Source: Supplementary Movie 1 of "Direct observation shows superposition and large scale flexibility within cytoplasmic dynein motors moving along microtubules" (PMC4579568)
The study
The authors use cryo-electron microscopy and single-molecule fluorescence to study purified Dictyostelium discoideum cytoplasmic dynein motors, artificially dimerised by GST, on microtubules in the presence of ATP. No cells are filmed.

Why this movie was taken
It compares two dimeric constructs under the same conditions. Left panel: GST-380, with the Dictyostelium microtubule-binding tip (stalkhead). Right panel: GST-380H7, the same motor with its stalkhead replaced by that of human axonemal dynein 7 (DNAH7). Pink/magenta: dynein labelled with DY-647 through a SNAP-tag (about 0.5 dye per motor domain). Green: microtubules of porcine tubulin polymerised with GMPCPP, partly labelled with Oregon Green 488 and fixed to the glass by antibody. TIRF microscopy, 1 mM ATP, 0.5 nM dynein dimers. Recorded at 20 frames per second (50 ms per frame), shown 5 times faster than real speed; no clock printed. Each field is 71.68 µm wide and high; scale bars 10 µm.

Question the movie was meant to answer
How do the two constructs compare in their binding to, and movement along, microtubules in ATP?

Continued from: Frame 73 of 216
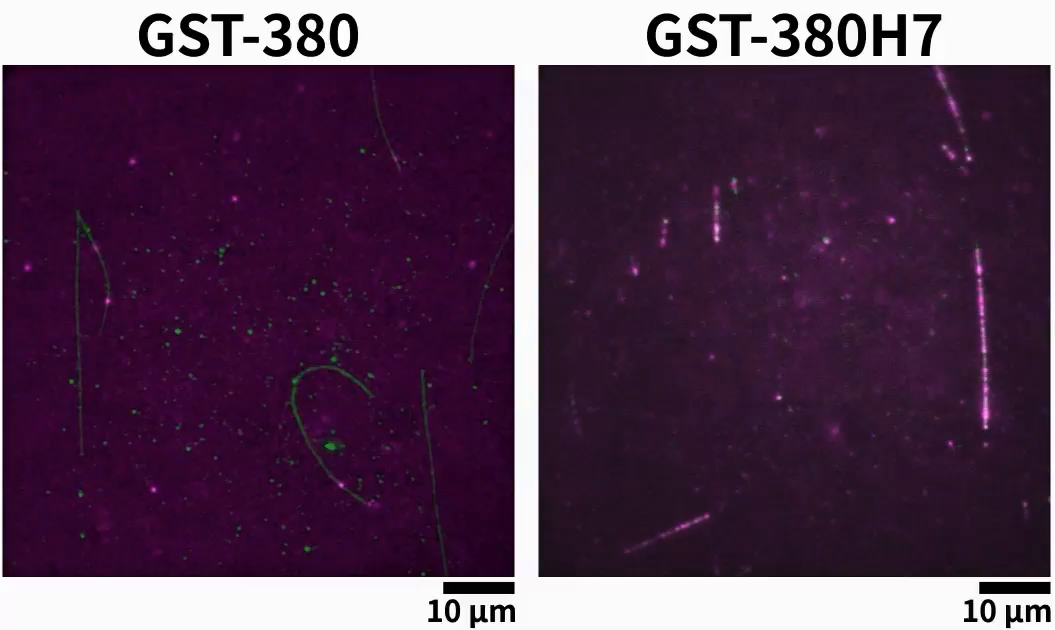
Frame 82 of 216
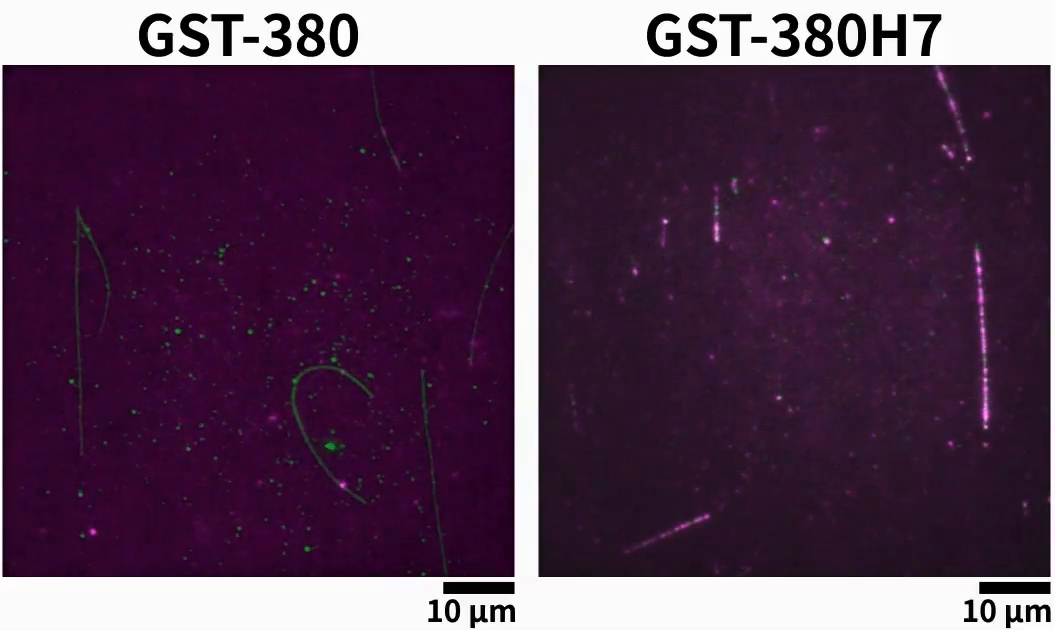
GST-380H7 motors make several clear advances. On the longest microtubule, the bead that left the upper tip moves about 0.7 µm toward the lower end. On the longer short filament, a faint bead sets out from the upper spot and moves about 0.6 µm down into the filament. On the stub beside the uppermost microtubule, dynein moves about 0.4 µm the opposite way, away from the uppermost filament's lower end. Each track keeps one direction, as expected if each microtubule's polarity sets the way its motors walk, and neighbouring filaments may point differently. At sparse sites release or bleaching wins: the recently filled short row dwindles and the isolated lower spot dims.

GST-380 dimers again release from most of the sites they held. The motors on the curved filament at the left disappear without visibly stepping away. On the lower arch, dynein signal vanishes and later returns at the original site, either a fresh motor or the same dye recovering from a dark state, so signal loss alone does not prove detachment. Another dimer appears late near the lower end of the right-edge filament.

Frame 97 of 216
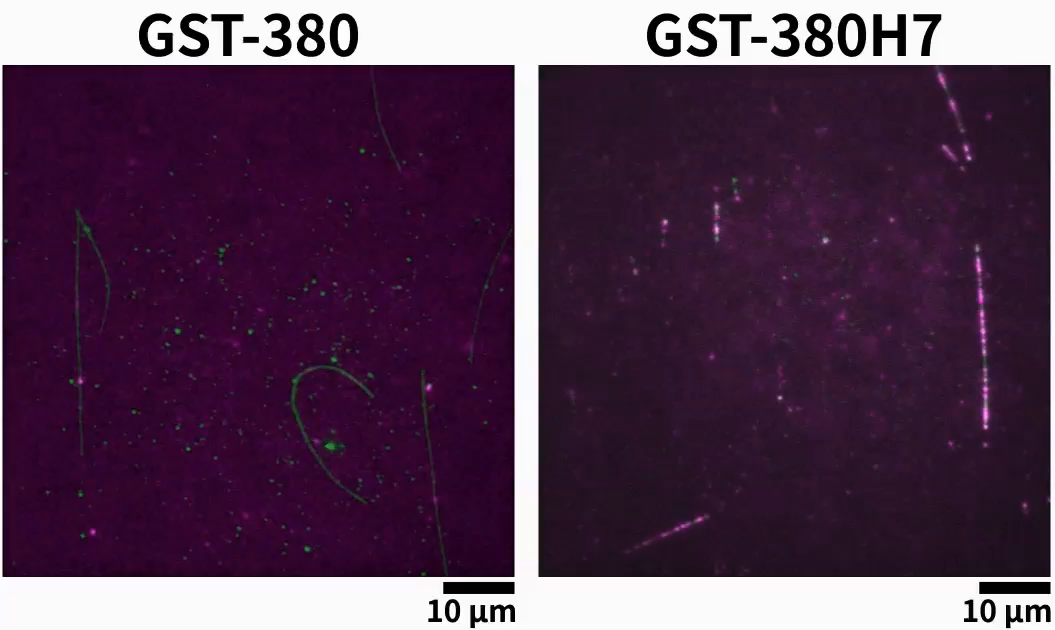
GST-380H7 motors keep walking through and between their coats. On the longer short filament, the faint bead continues about 1 µm further down and runs into the brighter stretch, partly filling it. On the longest microtubule, the bead from the upper tip moves on by about 0.4 µm, leaving bare tubulin behind it, so the exposed tip is partly a wake of departing motors. The stub beside the uppermost microtubule fills into a nearly continuous dynein line as its signal keeps drifting away from that microtubule. A faint row appears late above the isolated lower spot, which needs new binding. Much of the change in the last frame may be bunched by a compression refresh, but the bead tracks run steadily before it.

GST-380 dimers keep turning over. The motor on the lower arch holds briefly and is lost without a visible run. Late signals appear on the straight left filament and at the top and lower down on the arch's straight neighbour; the top one sits slightly beside the filament, so it may be stuck to glass. These separated arrivals fit fresh, short attachments.

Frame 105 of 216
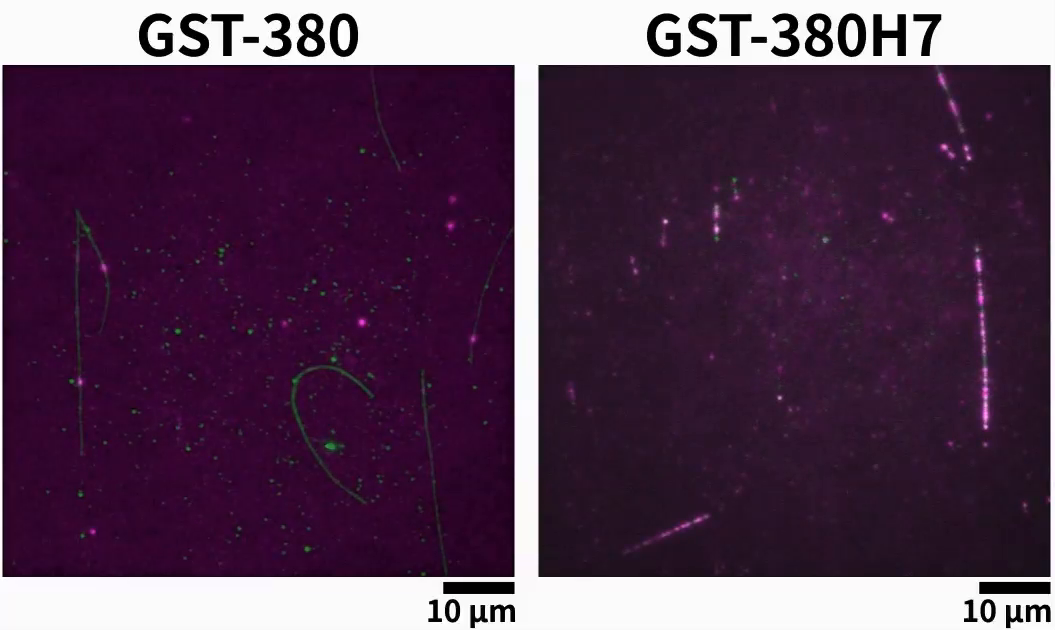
GST-380 dimers here show slow creep as well as brisk movement. The one on the straight left filament stays bound throughout but edges about 0.2 µm toward the lower end, while a glass-stuck spot nearby does not move at all, so it is probably stepping slowly or with pauses. The late arrival on the right-edge filament also starts moving toward that filament's lower end, and the one on the curved left filament begins to shift toward the junction of the two left filaments. The signal at the top of the arch's straight neighbour holds and dims, and the one lower down is lost. New spots on bare glass show that some arrivals are nonspecific.

GST-380H7 keeps its long coats while beads advance within them. On the longest microtubule, the bead from the upper tip gains about 0.3 µm and another near the middle about 0.2 µm, both toward the lower end, where dynein is dense. The bead on the longer short filament merges with the brighter stretch below. The stub shrinks to two beads, and the isolated bright site loses dynein but keeps tubulin signal, consistent with release or bleaching.

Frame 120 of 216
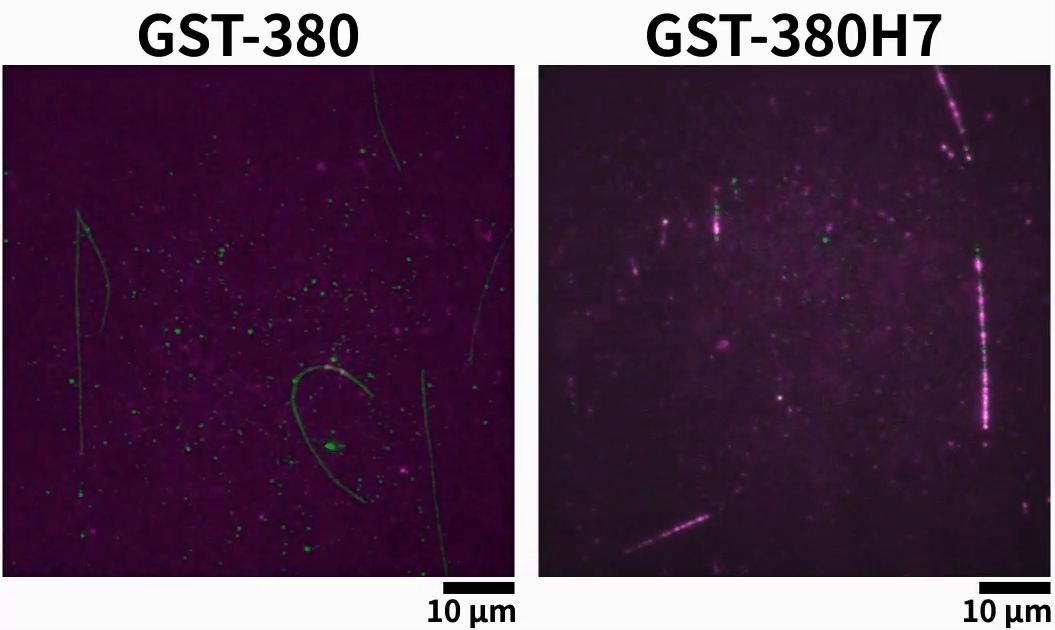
GST-380 dimers finish short moves and then release, leaving their microtubules almost bare. The motor on the curved left filament slides about 1 µm toward the junction of the two left filaments before it goes, and the one on the right-edge filament ends about 0.4 µm nearer the lower end than it began. The long-held one on the straight left filament creeps a little more and fades. Then only brief signals appear on the straight left filament and, late, near the crown of the arch. Glass-stuck spots vanish over the same frames, so bleaching may account for some losses, but the small displacements show that bound dimers can step.

GST-380H7 motors advance steadily along the longest microtubule: beads near its upper end and middle each gain 0.3–0.5 µm toward the lower end, and bare tubulin widens behind the first. On the slanted microtubule at the bottom, a bead moves about 0.7 µm toward the brighter end. On the longer short filament, upper beads fade as one bright bead builds lower down, which motors arriving from above could supply, although new binding would look similar.

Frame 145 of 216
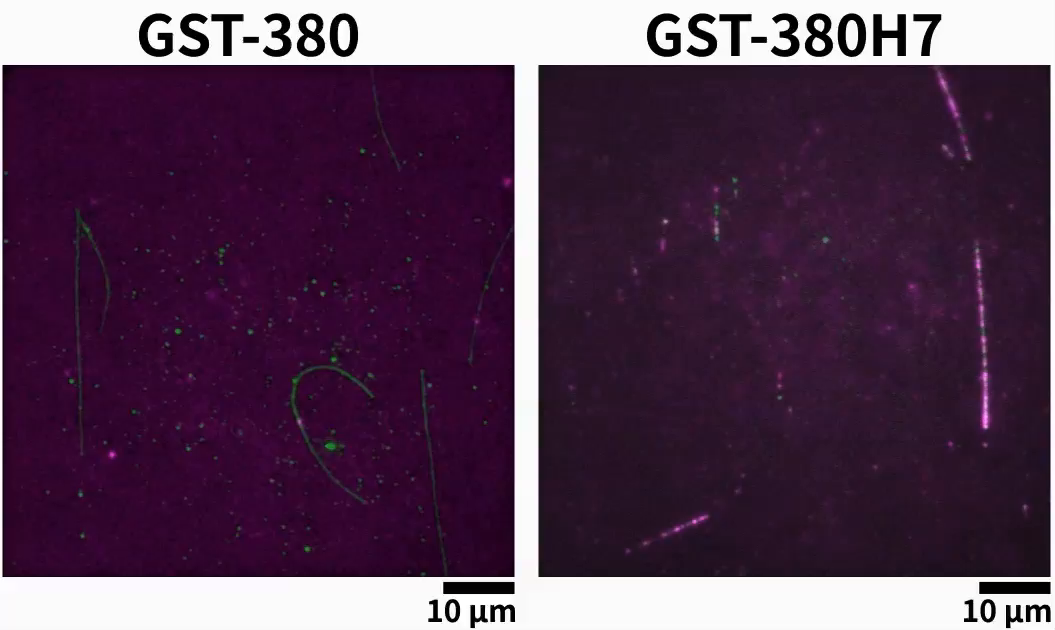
GST-380H7 motors walk in file along the longest microtubule. Several separate beads move toward its lower end, the clearest by about 0.6 µm, and dynein gets brighter at that end while the lattice upstream thins. Bleaching cannot brighten a site, so walking motors are probably piling up where the track ends, presumably the minus end. On the slanted microtubule, one bead gains about 0.5 µm toward the bright end and another sets off behind it. At the isolated lower site, dynein beside the tubulin-labelled point is joined late by a second spot further out, which appears without crossing the space between. That is a fresh landing, not an outward walk.

GST-380 dimers mostly hold briefly. The early crown signals on the arch are lost, others come and go at the shoulder and crown, and later one settles on the descending arm. Another on the right-edge filament brightens, nearly disappears and returns about 0.3 µm nearer the lower end, either a short step-run through a dim spell or a second landing. No continuous track joins the sites on the arch, so those are separate attachments.

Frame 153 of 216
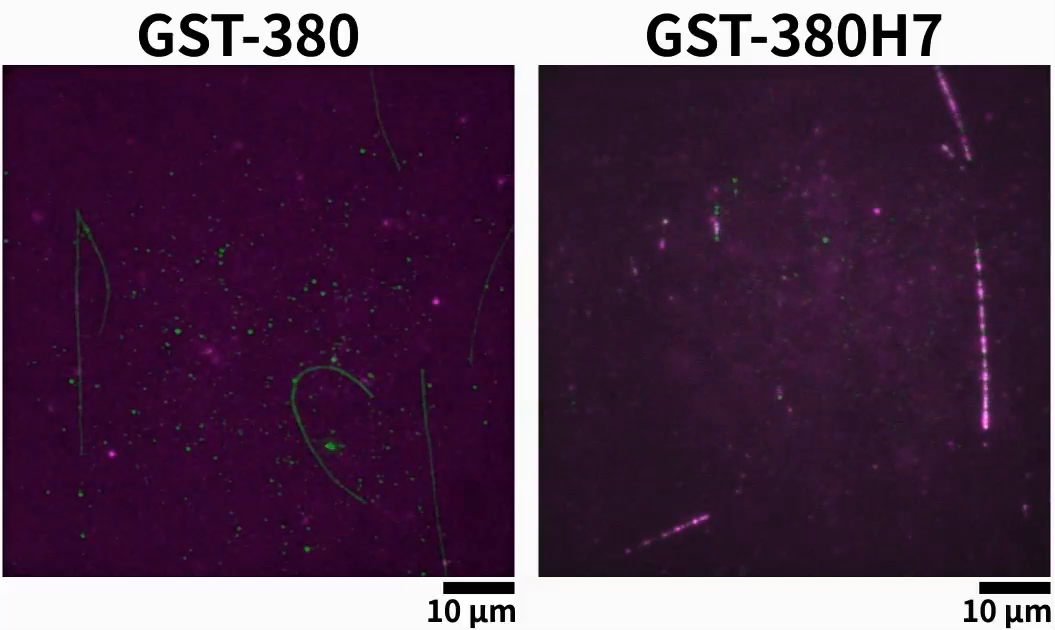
GST-380H7 motors show directed movement on sparse as well as crowded filaments. At the isolated lower site, the outer spot is lost, and the remaining one moves about 0.5 µm toward the tubulin-labelled point through intermediate positions. That continuous track is better evidence of walking than the separate outer landing was. On the uppermost microtubule, two beads advance toward the lower end by roughly 0.3 µm or more, and on the slanted one a bead gains about 0.2 µm. On the longest microtubule, the upper tip thins again while the extreme lower end stays the brightest part, as continued walking would leave it. The longer short filament keeps its lower bright bead as its upper one dims.

GST-380 dimers quickly vacate the descending arm of the arch and the right-edge filament, but one lands near the lower end of the arch's straight neighbour and holds on. It is close to where an earlier walker's run ended, though nothing shows that it walked there. The brightest new signals appear on bare glass, so motors still reach the surface while the microtubules hold few of them.

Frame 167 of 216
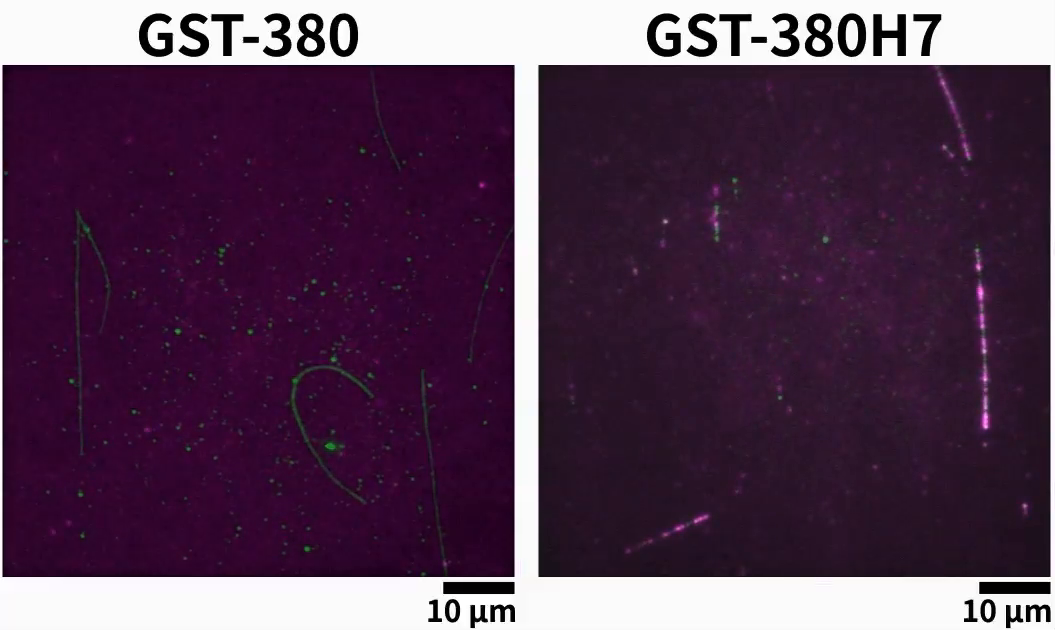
GST-380H7 motors continue slow runs on several filaments. On the slanted microtubule, a lone bead on a sparse stretch advances about 0.5 µm toward the bright end, and on the uppermost microtubule another gains about 0.6 µm toward the lower end. Because both cross mostly empty lattice, exchange within a coat cannot easily explain them; walking can. The long coats stay in place overall, with a bead on the lower part of the longest microtubule moving more slowly, perhaps held up by crowding. At the isolated lower site, new dynein appears 2–3 µm from the tubulin-labelled point without passing through intermediate positions, so that is a landing. The stub beside the uppermost microtubule loses dynein, by release or bleaching.

A GST-380 dimer near the lower end of the arch's straight neighbour stays bound throughout with almost no advance, one of this construct's long holds. Another lands near the bend of the curved filament at the left but is gone within a few frames, and a bright spot on bare glass lasts about as long. Otherwise the microtubules are almost bare, consistent with mostly brief attachment in ATP.

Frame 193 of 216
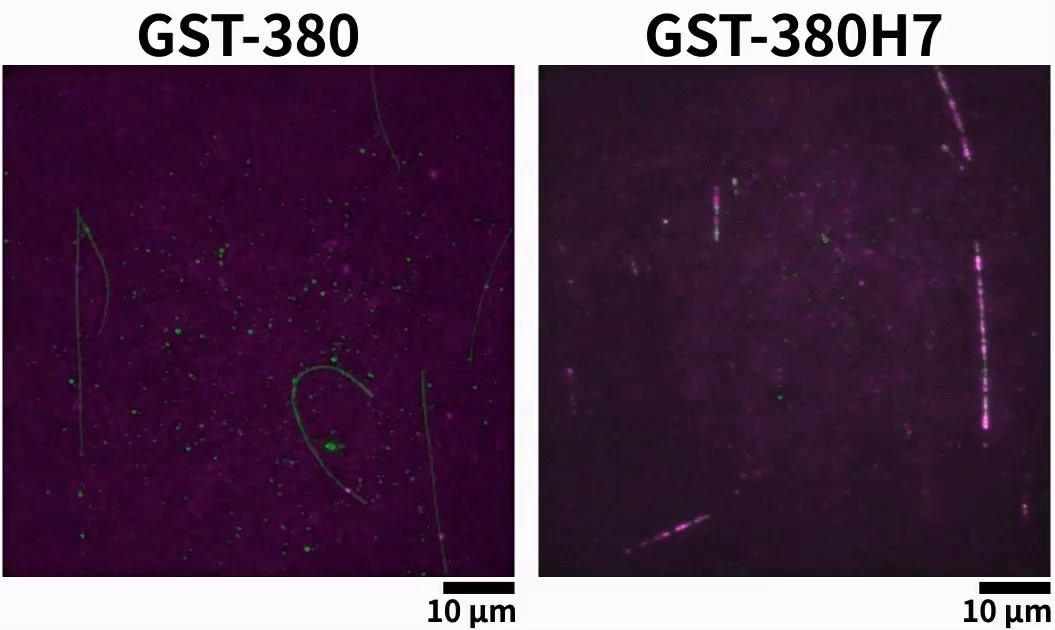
A GST-380 dimer makes one of its longest attachments: it lands low on the descending arm of the arched microtubule early in the interval and keeps its place to the end, with no measurable advance. The long-held one on the arch's straight neighbour is lost early, and a new one arrives there late. Others touch the arch's shoulder, its opposite tip and the lower end of the straight left filament but are soon gone. The Dictyostelium stalkhead can therefore hold without stepping, perhaps in an inactive or stalled motor, though most attachments end quickly.

GST-380H7 motors keep walking. The lone bead on the slanted microtubule travels about another 0.8 µm and reaches the next cluster, close to 2 µm from where it set out, and the bead on the uppermost microtubule reaches the dynein near the lower end. On the longest microtubule the upstream stretches are now beaded and thin while the lower end stays bright, as expected if arrivals there offset losses. The longer short filament shows more tubulin at first, then regains dynein along its upper half late on, which requires new binding. The isolated lower site loses its motors.

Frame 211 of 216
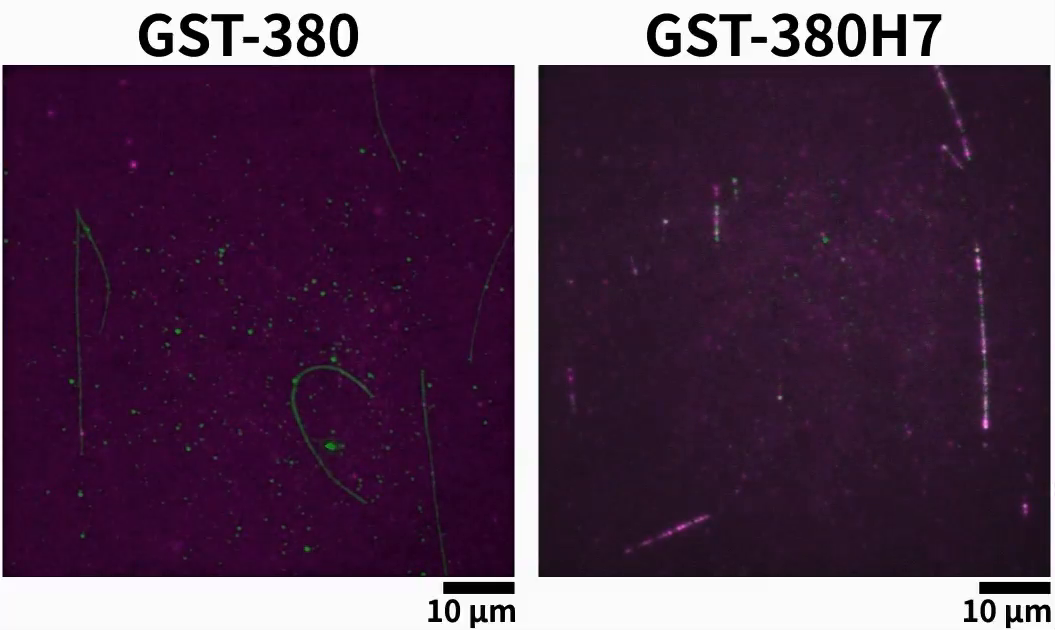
GST-380H7 motors still bind, walk and gather. On the longer short filament, the dynein that had newly filled the upper half shifts down by more than 1 µm over about ten frames, leaving a top bead, a gap, and a filled stretch below; this repeats the downward movement seen on that filament before, although its fixed tubulin specks blur the path. On the slanted microtubule, a bead gains about 0.4 µm toward the bright end while dynein fills gaps, so motors also arrive from solution. More tubulin shows in the middle of the longest microtubule, but its lower end stays bright. At the isolated lower site, the faint outer signal is lost as dynein brightens at the tubulin-labelled point, the direction of the earlier continuous track there.

The long-held GST-380 dimer on the arch is lost early. One on the arch's straight neighbour then advances about 0.3 µm toward the lower end, as the earlier walkers there did, before it goes; others briefly occupy the right-edge filament and, late, the lower part of the straight left one. The DNAH7 stalkhead thus supports far greater occupancy, probably through tighter binding, but both constructs move.

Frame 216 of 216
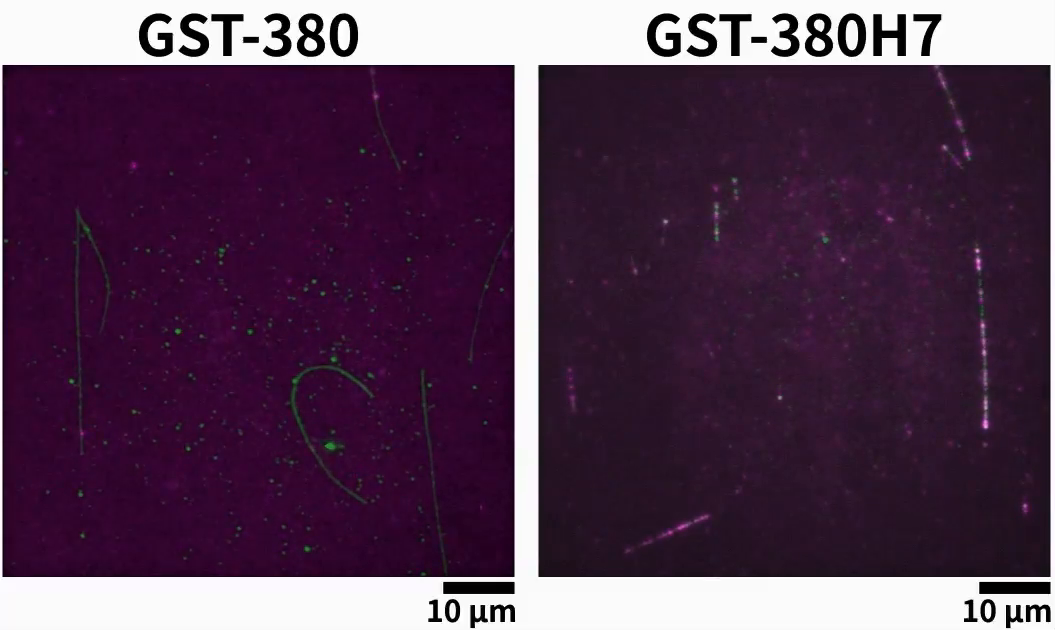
A GST-380 dimer binds high on the uppermost filament and is still there a few frames later, while the one low on the straight left filament stays put throughout. Neither advances visibly, and the other microtubules remain essentially bare. The Dictyostelium stalkhead can hold for a while in ATP, but arrivals are too rare, or releases too frequent, to build up a coat at 0.5 nM. The bright glass-bound signal dims in place, so bleaching still limits how far lost spots can be read as release.

GST-380H7 motors change little in so few frames: the bright lower end of the longest microtubule persists, the bead on the slanted microtubule edges only about 0.1 µm further, and there is slight thinning on the uppermost and short filaments. So short a window hides the slow walking that the bead tracks have shown over tens of frames. A brief new signal off any clear filament is probably dynein touching glass. The final picture, a sparse track for GST-380 and a patchy coat brightest at one end for GST-380H7, fits a DNAH7 stalkhead that releases slowly and lets motors walk slowly until the track runs out.

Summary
Each dynein's AAA+ ring hydrolyses ATP and, from other work, signals through its stalk to alternate the stalkhead between weak and strong tubulin binding; GST joins two motors so one can hold while the other steps. Here only the stalkhead differs. GST-380 dimers landed at scattered sites and usually left within about six frames, so their microtubules stayed nearly bare from frame 1 to frame 216. A minority made short runs, most clearly on the arch's straight neighbour at frames 17–32 (about 1 µm) and 32–40 (about 0.5 µm), both the same way. A few held for long without much advance, as on the curved left filament (frames 40–77), the arch's neighbour (148–173) and the arch (169–198). GST-380H7 coated several microtubules from the start. Beads in those coats crept along, one direction per filament, and over the movie the coats grew patchy upstream while the lower end of the longest microtubule stayed bright. Refilling near frames 64 and 193 shows that new motors still bound. If each frame lasts 50 ms the movie spans 10.8 s, but playback is accelerated and frames may have been skipped; the speeds below suggest a few times longer, so frame numbers are safer than absolute times.

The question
The movie answers it. GST-380 attaches sparsely and usually briefly, whereas GST-380H7 occupies its microtubules densely (frames 1, 35, 73, 145 and 216). At equal concentration, the DNAH7 stalkhead probably binds more tightly, mainly by slowing release, although faster attachment was not measured separately; other work also reports high affinity for this stalkhead (PMC6978368, PMC6629372). Both constructs move. The clearest GST-380 runs cover about 65–95 nm per frame. GST-380H7 beads mostly cover about 15–60 nm per frame, over 1–2 µm, while tubulin-linked specks stay fixed. On the three longest coated microtubules this movement keeps one direction almost throughout; the stub beside one of them runs the other way, as opposite polarity would allow. Published speeds are 610 nm/s for the native and 190 nm/s for the chimeric dimer (PMC6978368), so the order, fast and brief against slow and persistent, agrees. At 50 ms per frame GST-380 would be two to three times too fast, which suggests skipped frames. Microtubule polarity is unmarked, so minus-end travel is inferred.

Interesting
First, the lower end of the longest GST-380H7 coat brightened by about half between frames 25–36 and 145–156 while the middle lost about a third of its signal. Bleaching cannot brighten a site, and beads move toward that end, so motors are probably piling up where the track ends. My confidence is moderate; local binding could add to it. Polarity-marked microtubules, with sparse labelled motors diluted into unlabelled ones, would test this.

Second, tighter grip seems to cost speed: GST-380H7 stays on longer but advances less per frame. Slow release of the rear head could limit each step, or crowding could slow the coat. Lone beads on sparse stretches of the slanted and uppermost microtubules (about frames 132–192) were also slow, which favours the stalkhead, but only a few were followed. Speeds at lower dynein concentrations would separate these.

Third, GST-380 attachments range from a few frames to more than thirty, and the longest ones hardly moved. This could be simple random release, different nucleotide states, one versus two heads engaged, or damaged motors. That dwells and movement vary is fairly sure; the cause is not. Dwell times and speeds across ATP concentrations, with bleaching correction and monomer controls, would help.

